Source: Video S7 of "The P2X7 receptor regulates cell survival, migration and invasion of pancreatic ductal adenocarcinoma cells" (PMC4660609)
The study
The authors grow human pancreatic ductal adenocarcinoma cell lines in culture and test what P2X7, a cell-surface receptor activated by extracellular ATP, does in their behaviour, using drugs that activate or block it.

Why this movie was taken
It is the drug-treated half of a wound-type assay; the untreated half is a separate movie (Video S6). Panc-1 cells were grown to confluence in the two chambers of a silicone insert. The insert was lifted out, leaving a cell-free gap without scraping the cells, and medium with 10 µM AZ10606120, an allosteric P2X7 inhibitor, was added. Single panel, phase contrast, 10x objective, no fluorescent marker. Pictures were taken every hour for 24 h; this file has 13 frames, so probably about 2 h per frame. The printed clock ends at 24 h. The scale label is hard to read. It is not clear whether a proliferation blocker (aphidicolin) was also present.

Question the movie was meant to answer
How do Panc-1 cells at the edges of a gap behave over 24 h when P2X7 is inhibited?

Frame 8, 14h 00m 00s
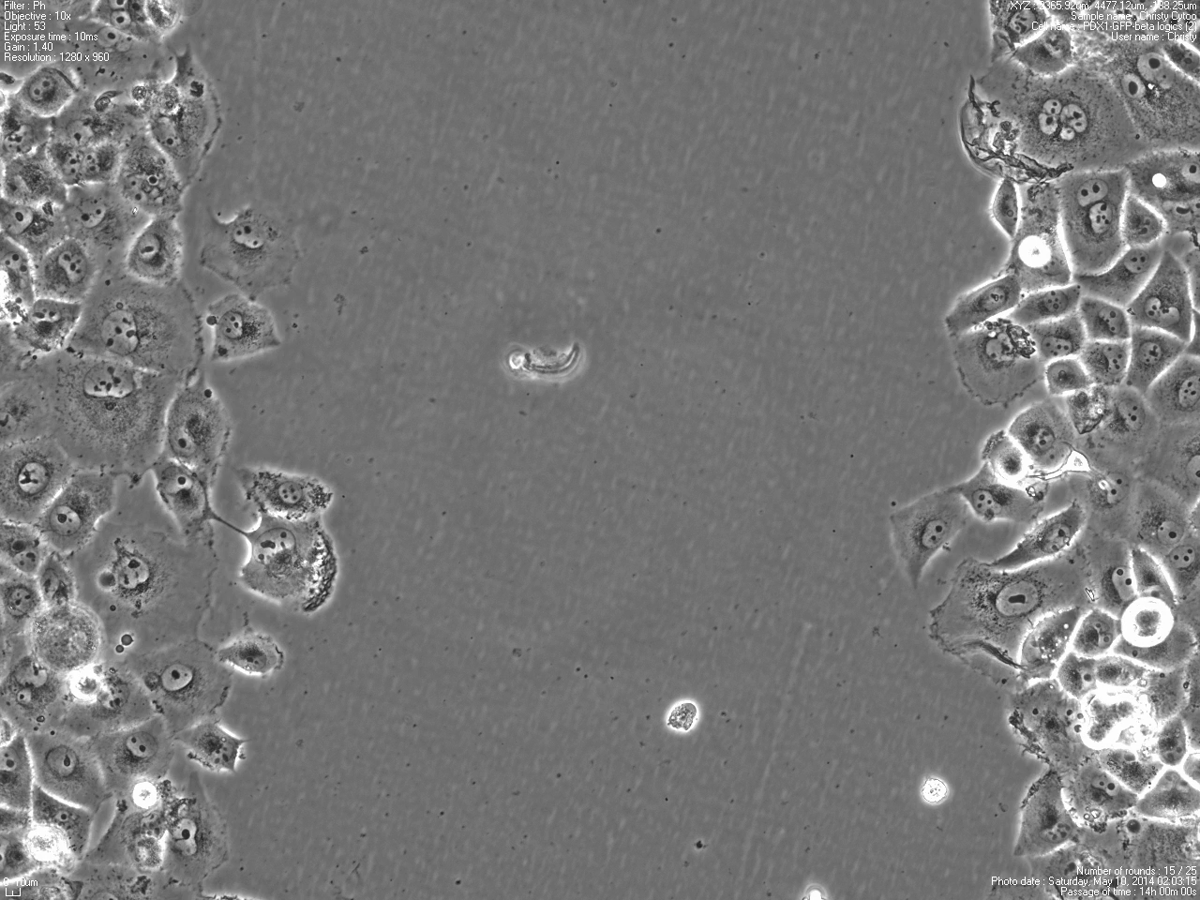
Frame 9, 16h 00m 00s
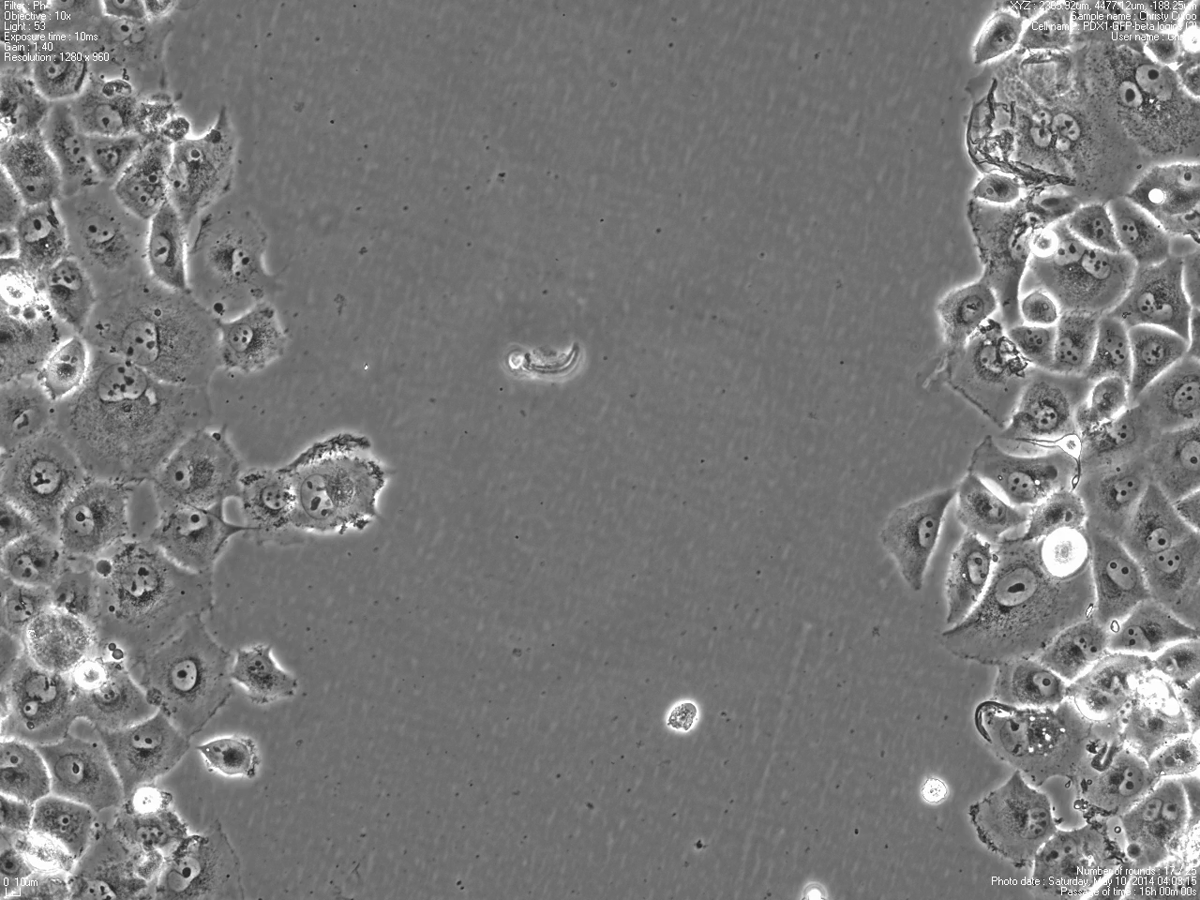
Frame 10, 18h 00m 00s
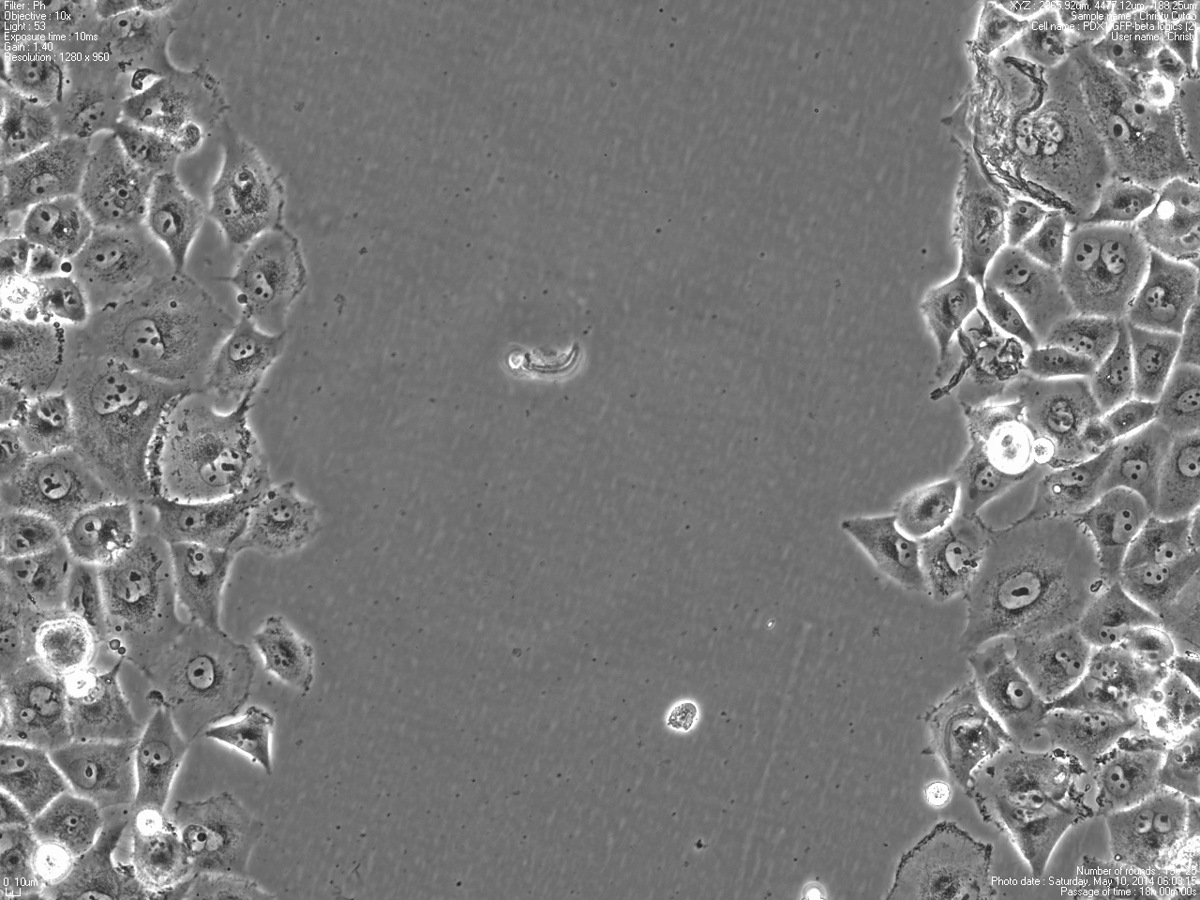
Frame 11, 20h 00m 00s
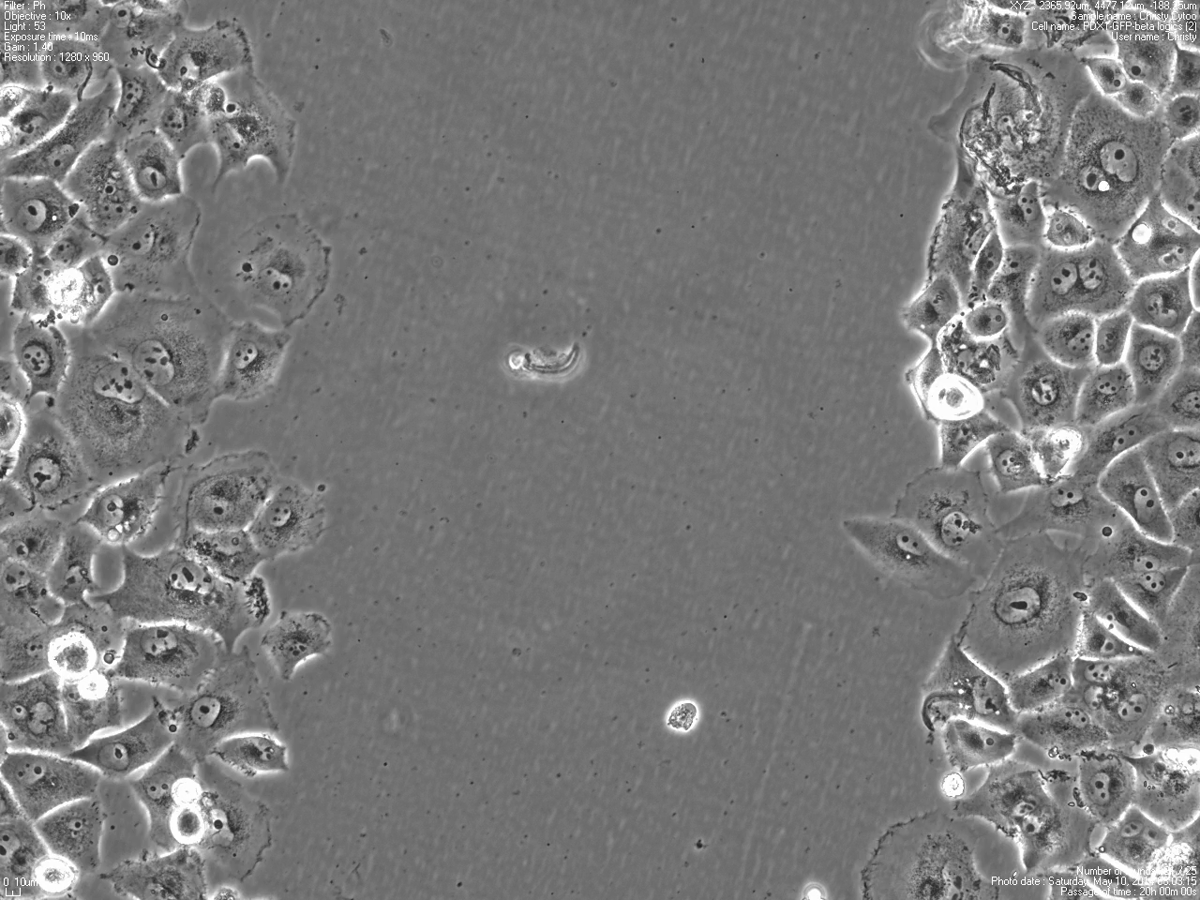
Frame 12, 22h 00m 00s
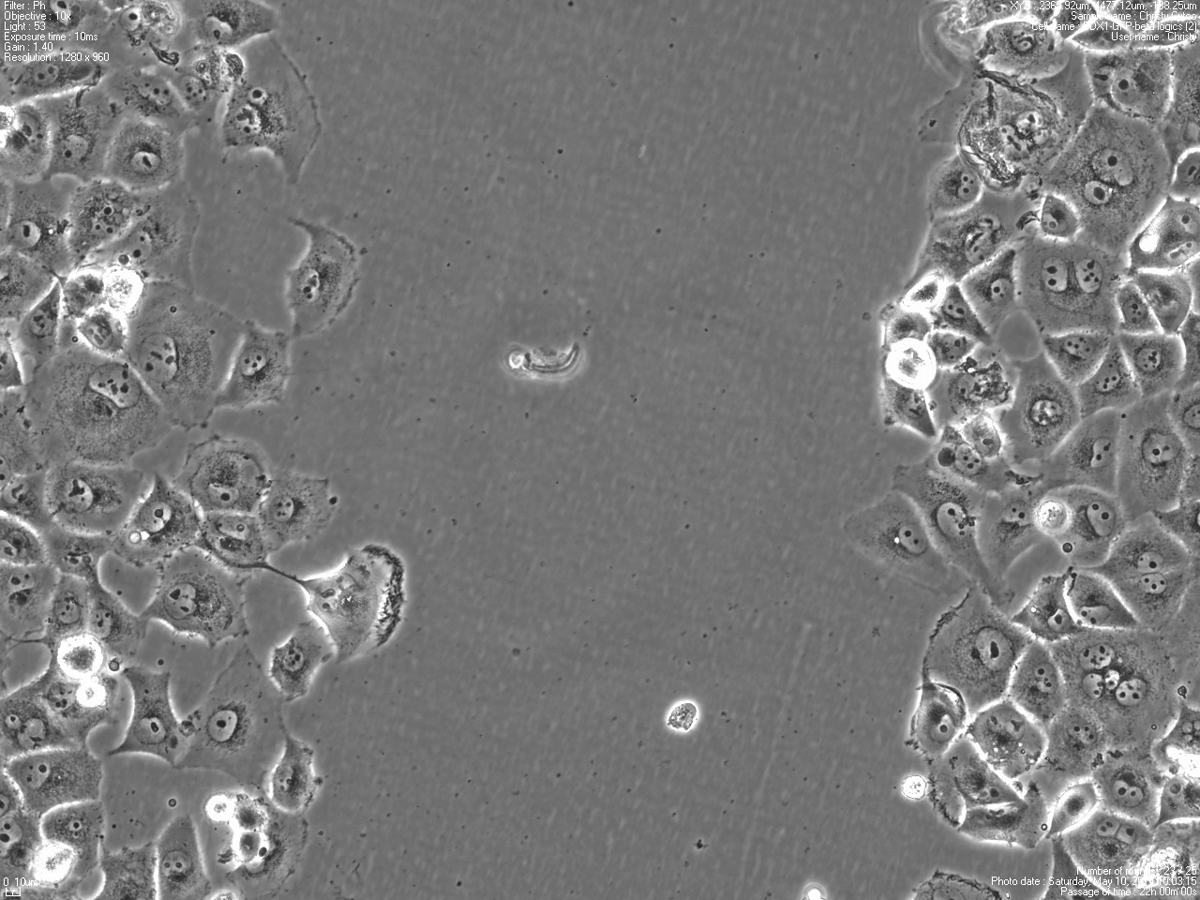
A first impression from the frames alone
A rounded, undivided cell takes a nearly straight path over or through the sheet to the free edge. Seen in frames: linking the bright round cell by position from 14 to 24 h gives a diagonal path with almost no reversal. By eye on the contact sheets, using the roughly 610 µm starting gap as scale, net displacement is about 270 µm and nearly equals path length. Steps shorten as it nears the rim. This is several times faster than the front and much straighter than the spread leader on the opposite margin. Debris fixed in the gap stays put, so stage drift is excluded. A loose sphere in the gap is also nearly still from 14 to 18 h, which argues against steady medium flow, though it may simply have been stuck. Inference: the cell may use low-adhesion, amoeboid-like motility, neighbours may convey it outward, or an underlying cell may carry it; at 24 h a spread, spiky-rimmed cell lies beneath or around it. Its brightness would normally get it dismissed as mitotic or dead. Identity is linked over 2 h gaps, so different round cells could be chained by mistake.

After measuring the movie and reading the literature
Round cell crosses cancer-cell sheet to its edge
One unusually large round cancer cell moved almost straight across its neighbours to the edge of the gap over ten hours; what moved it is untested, and being carried or drifting on other cells is somewhat more likely than crawling by itself.

Two limits come first. The case is one cell in one field. And the direct test of my preferred explanation, a single neighbour that keeps step with the round cell through all five intervals, came out negative.

Panc-1 cells line a gap, and some sit on or in the sheet as bright balls. The first reader singled out one at the right margin. Its path is real. It is the largest bright round object on that margin in frames 7-13, radius 22-25 px against 20 px or less for the others, and it looks alike from frame to frame. From 14 to 24 h it moved 402 px net along 408 px of path, with steps falling from about 110 to 52 px per 2 h, while fixed debris moved at most 2 px. Outward it went 271 px against 87 px for the front. It was already round at 8-10 h, so an ordinary division does not fit.

It is also unusual here. Of 14 other round objects followed for at least five frames, 2 outpaced the front, with ratios 2.05 and 1.34 against 3.1, and none was straighter than 0.88. In the untreated movie 0 of 11 matched it. That says nothing about the drug: one field each, chosen after looking.

What moved it is open. The reader's argument against flow is weak: the still gap sphere had earlier crossed the gap on an equally straight, slowing line, so round bodies can travel straight here without crawling. Yet that sphere first went the opposite way and was still during the ball's fastest steps. In the untreated movie one round cell stayed beside a spread cell's nucleus for 12 h, 166 against 165 px outward, and ended as granular debris. Being carried is thus possible in this culture, shown in one cell that was slower and less straight. The ball ends within a spiky spread rim at the edge, which fits carriage and equally the ball's own spreading.

I put carriage with changing carriers at about 45%, active low-adhesion motility 25%, drift or rolling 20%, the rest 10%. Faster images with a viability dye would decide.

The paper plots gap area only; Fig. 8c shows unmarked round cells in both conditions, and keyword reading found nothing on them. The nearest paper opened, PMC8124513, describes viable rounded cells that leave and rejoin adherent cancer cultures, without directed travel in the passages read. What is left as new is one path of unknown cause: a sound observation of low interest.

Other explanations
1. Active low-adhesion crawling, about 25%. For: straight, 3.1 times the front's outward movement, no constant carrier. Against: no polarity or blebs seen; neither can be tested at 2 h and 10x.
2. Medium convection or rolling of a loose or dead cell, about 20%. For: a loose sphere here took a straight, slowing path and moved up-left in frames 11-13 (39, 89 px), when the target also went up-left. Against: the sphere was still in frames 6-9 during the target's fast steps (it may have been stuck); its early direction was opposite.
3. Different round cells chained, about 5%. Against: unique size on that margin.
4. Other, including an arrested mitotic cell that is carried, about 5%. Ordinary mitosis does not fit: 12 h or more without division. Long-lived round cells also exist untreated (one of 21.5 px in frames 2-13).
5. Sheet conveying it: rejected, front 87 px against 271 px outward. 6. Drift: rejected, 2 px or less.

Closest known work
Nearest opened: PMC8124513 (by keyword). Same: adherent cancer lines (SW620, C33a, HeLa) hold viable rounded cells, mostly arising at or just after division, that can reattach. Left as new: a single rounded Panc-1 cell travelling straight over or through a sheet to a free edge; the passages read do not report directed travel.
PMC7281339 (opened by keyword): PANC-1 in 3D collagen migrates individually by invadopodia, BxPC-3 partly amoeboid. Does not support amoeboid motion in Panc-1, but 3D.
PMC6589087 (opened by keyword): epithelial-mesenchymal contact inhibition; passages returned are methods only, nothing on cells travelling on top.
PMC4651903, PMC6370915 (not opened, search openings): rounded amoeboid melanoma migration.
Searches for cells carried by migrating neighbours: no match, limited to titles and abstracts.

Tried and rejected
Carrier test with hand-marked nuclei: no chain over all intervals, and chance matches too many to use. Automatic linking missed the target and swapped one S6 cell, which I followed by hand. Patch matching was dominated by background and edges, so neighbour motion is by eye only. Counts of such cells with and without drug: not done, one field each at different density. Cannot be run on these files: viability, z-position, faster sampling, ROCK or myosin inhibition.

